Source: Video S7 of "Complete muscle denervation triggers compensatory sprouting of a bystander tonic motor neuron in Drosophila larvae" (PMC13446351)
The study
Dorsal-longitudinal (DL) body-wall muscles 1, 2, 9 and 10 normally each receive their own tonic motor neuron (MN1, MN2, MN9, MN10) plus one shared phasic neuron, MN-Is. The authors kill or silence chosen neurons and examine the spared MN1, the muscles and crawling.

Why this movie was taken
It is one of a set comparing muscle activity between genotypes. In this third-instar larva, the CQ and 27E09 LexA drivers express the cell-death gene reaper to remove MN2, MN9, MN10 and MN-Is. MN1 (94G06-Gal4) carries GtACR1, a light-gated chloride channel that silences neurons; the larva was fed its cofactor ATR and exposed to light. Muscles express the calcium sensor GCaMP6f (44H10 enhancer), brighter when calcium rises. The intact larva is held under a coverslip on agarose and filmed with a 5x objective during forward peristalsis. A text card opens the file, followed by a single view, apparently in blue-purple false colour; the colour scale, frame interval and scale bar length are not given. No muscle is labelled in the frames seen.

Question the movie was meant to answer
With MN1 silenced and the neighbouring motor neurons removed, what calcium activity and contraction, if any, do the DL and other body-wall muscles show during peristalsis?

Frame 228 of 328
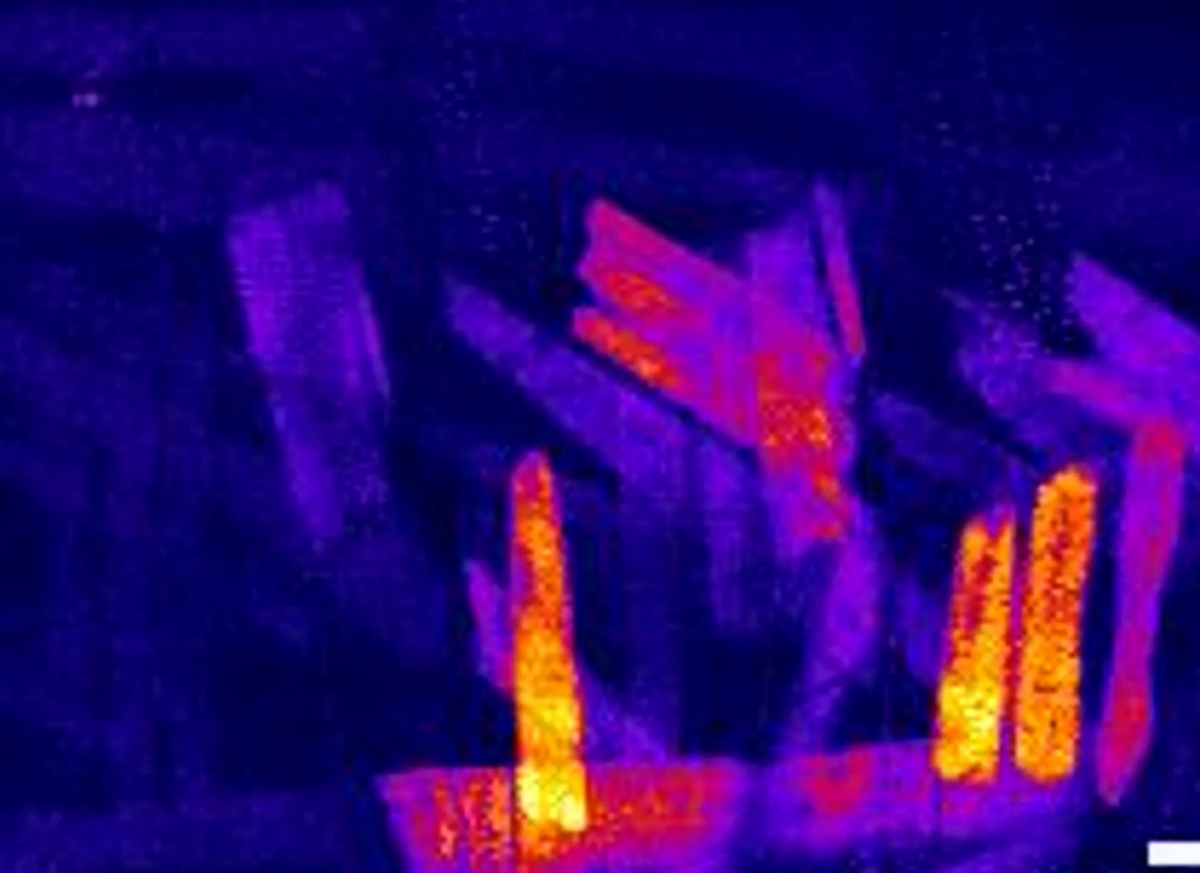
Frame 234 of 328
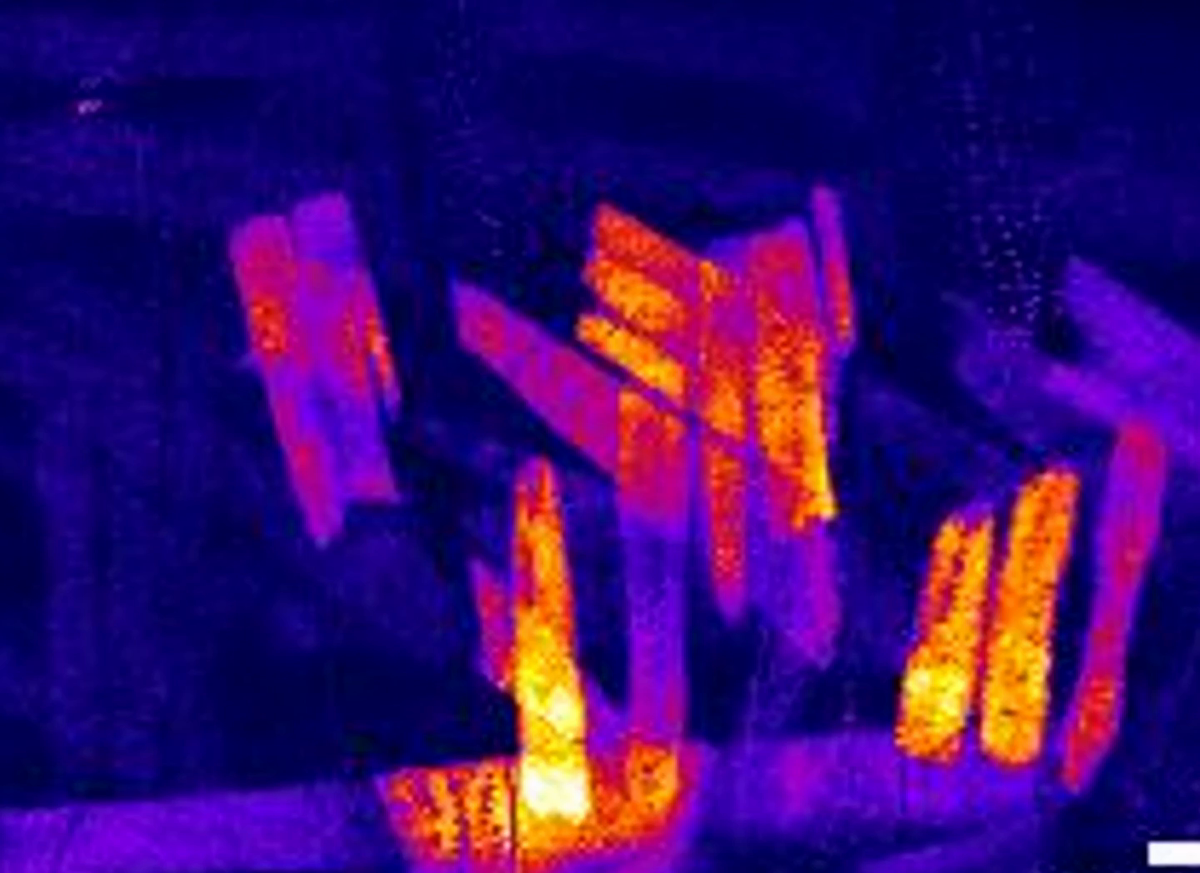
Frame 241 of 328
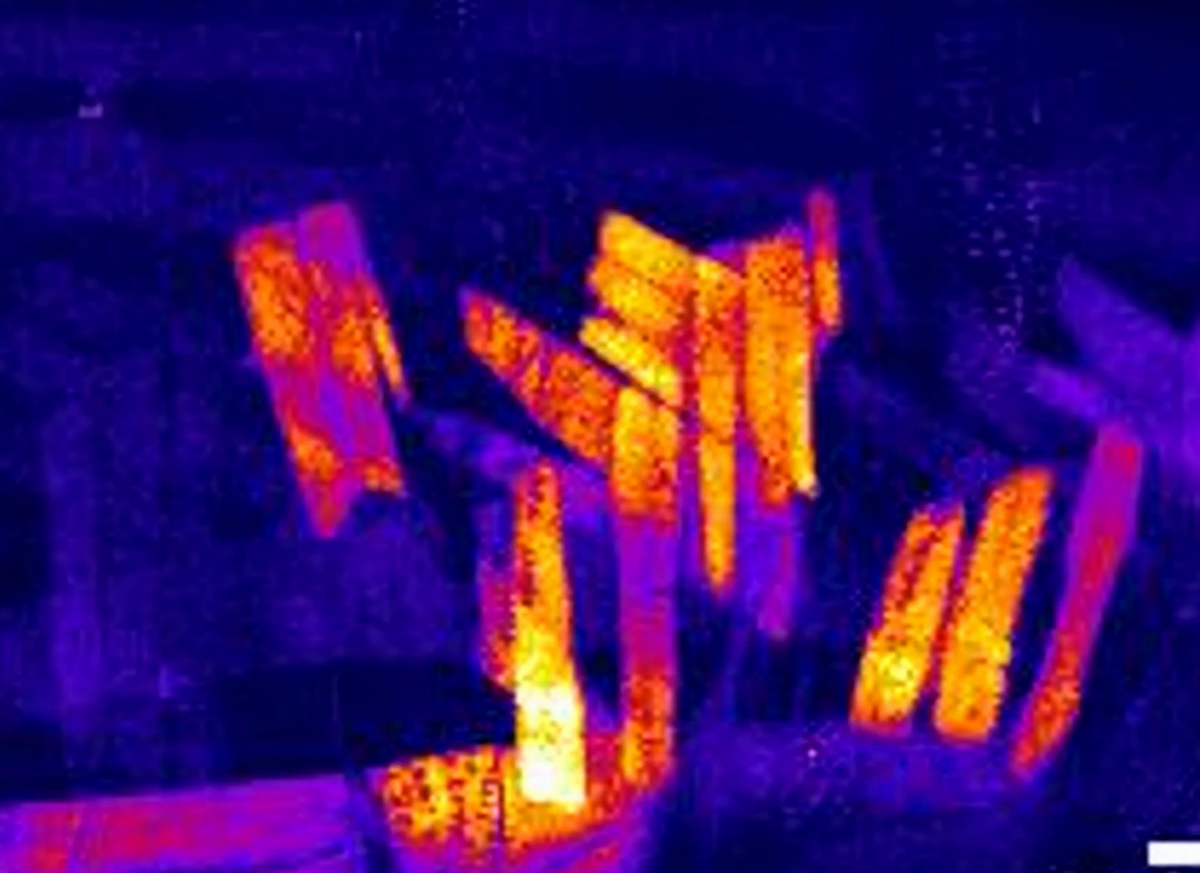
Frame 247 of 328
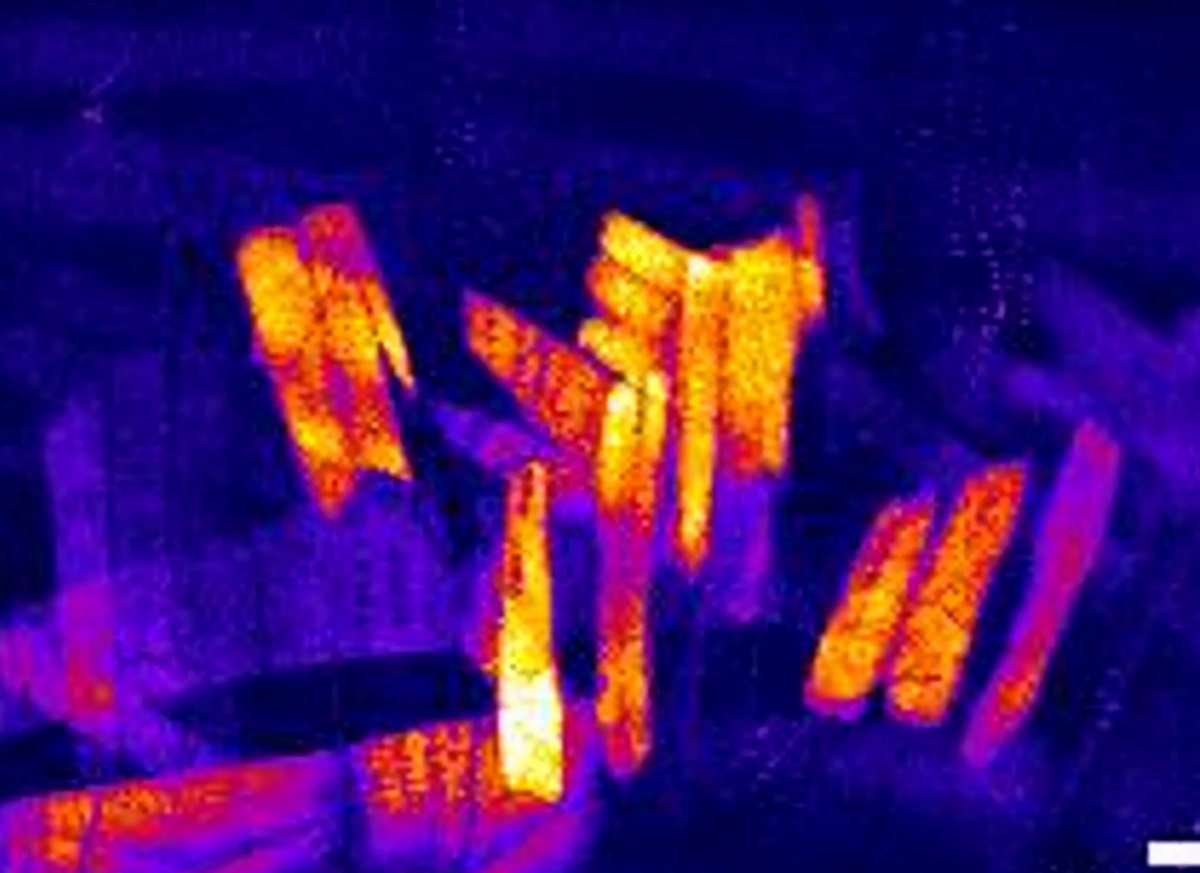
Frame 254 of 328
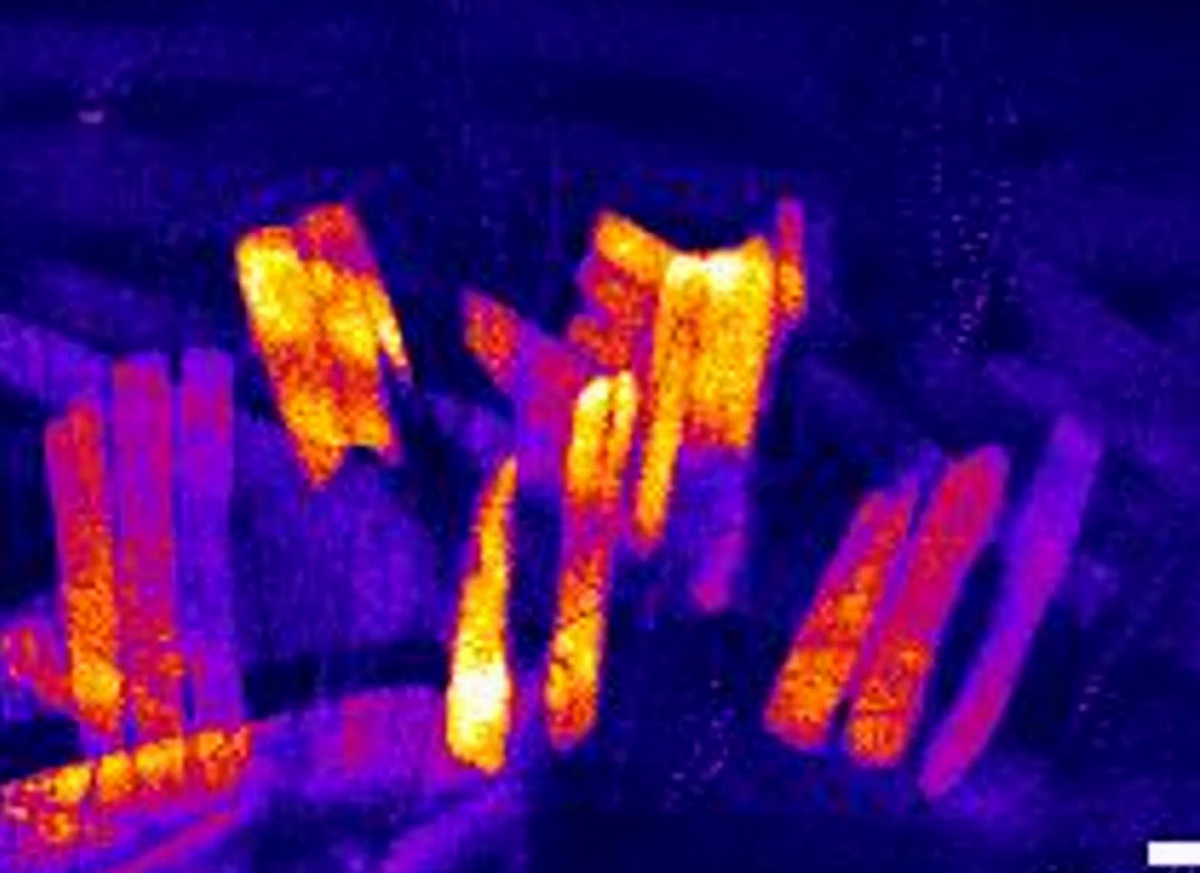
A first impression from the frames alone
One muscle group switches on and off almost together in two neighbouring segments, and in the third segment it precedes the ventral longitudinal. Seen: the second segment's steep fibres are barely outlined at 224. At 228 they and their counterparts one segment ahead are both lit, when the third segment's ventral longitudinal has not clearly begun; that fibre glows by 234. Both steep groups also fall to a low level together between 267 and 280, while upright fibres in the same two segments are clearly out of phase at 280 (third still bright, second dim). This group therefore has a much smaller intersegmental lag than the uprights, and in the third segment it breaks the longitudinal-first order that the notes generalise. Inference: this pool may receive premotor drive spanning two segments, or drive timed differently from the longitudinals, perhaps altered by dorsal motor neuron loss. Coarse sampling could hide a lag shorter than one camera image.

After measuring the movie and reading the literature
Matching muscles switched on together in neighbouring segments
In one crawling wave of one larva, a steep upper-side muscle group lit up in two neighbouring body segments within one camera image but dimmed in one after the other; none of four other larvae clearly showed the same simultaneous start, so an uneven wave filmed too slowly is the likeliest, but untested, explanation.

A forward crawl in a fly larva is a wave of contraction passing from tail to head, and each muscle normally fires in one segment after the other. The first reader saw a steep dorsolateral group that seemed to skip this delay, coming on and going off together in two segments, and starting before the ventral longitudinal muscle in the front one.

The tests that would settle this could not be run: raw timestamped traces over many waves, and a control in which the group can be followed. What follows is one wave in one larva, timed to one camera image.

Half of the observation holds. The steep fibres of both segments leave baseline in the same image, frame 228, with an interpolated lag of 0.1-0.4 image; in 4 of 4 other homologous pairs the lag is longer, 1.8-6.9 images. The patch is probably the true homologue, one segment length away. But the two groups do not go off together: the front one falls 0.7-1.7 images later, much like the ventral longitudinals. Its lead over the ventral longitudinal, 0.3 image, cannot be resolved.

Drive shared across two segments is not shown. At frame 228, 4 of 13 other regions also start, and several active ones step up. The second-segment steep group is the late one, six images behind its own ventral longitudinal, while the third segment is closer to published order: muscles 18 and 19, my inferred identity for some of these fibres, are grouped with ventral longitudinals 12 and 13, ahead of the uprights. I therefore favour an uneven wave, coarsely sampled. Against it, activity was slow but not stopped before 228, and a burst alone does not explain why the steep pair is tighter than the other four.

In other larvae, 0 of 4 measurable movies show a lag below one image at every threshold. It is about 40 frames with the same ablation but MN1 active and 12.6-17.7 images in the MN1-spared silenced larva. Counter to my reading, it is shorter than for uprights in the fully silenced larva and in one of two pairs in the fully ablated larva, though longer at most thresholds in the second pair. The control could not be measured.

The source paper prints an image with both groups lit in Figure 4A but measures only dorsal longitudinal muscles. The nearest known work is the crawling atlas; synchronous segments are known for lateral transverse muscles between waves.

Seen: a near-simultaneous start in one wave. Untested: its cause, and any role of motor neuron loss.

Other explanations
1. Premotor drive spanning two segments, or otherwise timed differently, for this pool (about 12%). For: shortest onset lag of 5 pairs here; shorter than uprights in mmc5 and one of two pairs in mmc4. Against: about 40 frames in mmc7 and 12.6-17.7 images in mmc6; staggered falls here, 5.7 images in mmc5; longer than uprights at 25% and 50% in the second pair of mmc4. Untested: no neuron was recorded or manipulated for this.
2. Timing altered by loss of dorsal motor neurons, including MN-Is, which is listed as innervating 18, 19 and 20 (about 12%). For: a plausible route to late second-segment firing. Against: same ablation with MN1 active (mmc7) has a long lag. Untested: one wave per genotype and no measurable control.
3. Wrong homologue or overlap (about 8%). For: second-segment steep fibres overlap obliques and uprights; thin fibres sit at different heights in the two segments. Against: spacing of one segment; the ROI was placed clear of the oblique bands.
4. A missing camera image between 221 and 228, or another playback fault (about 8%). For: no timestamps, abrupt change at 228. Against: none decisive; the rise itself is far above noise.

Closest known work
Nearest: PMC6994239 (Zarin 2019; opened). Same muscle sensor in intact larvae; forward groups F1-F4, with 18 and 19 in F2 alongside 12 and 13, and 21-23 in F4; reports highly variable crawl structure. Same: early dorsolateral fibres with VL, late uprights. Differs: unmanipulated second-instar larvae; the passages read give no lag between segments per muscle. Left as new: only that in one wave of a manipulated larva this group started in two segments within one image.
PMC10409504 (Liu 2023; opened): segment-synchronous contraction, but of lateral transverse muscles between waves.
PMC6572865 (Kohsaka 2019; opened): interneurons feeding back to the adjacent segment to time transverse muscles, giving delayed drive.
PMC4637366 (Pulver 2015; opened): intersegmental delay scales with cycle period, as a whole-segment measure.
PMC13615696 (opened): homologous muscles active along the whole body axis, in rolling.

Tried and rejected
Joint switch-off: rejected. Steep before ventral longitudinal in the third segment: 0.3 image, unresolved. Frame-by-frame timing: impossible, frames are duplicated. Patch belonging to the second segment: unlikely from spacing. Control (mmc3): traced but discarded, because the posterior steep group is off the edge before contraction and the ROI slipped off the second-segment group at frame 263; its crossings, which would give zero or negative lag, are not evidence. Other movies were traced with hand-placed ROIs and limited tracking; the slow graded rise in mmc4 makes its lag depend on threshold, its rear steep ROI is close to oblique fibres, and ROIs in mmc7 are coarse.

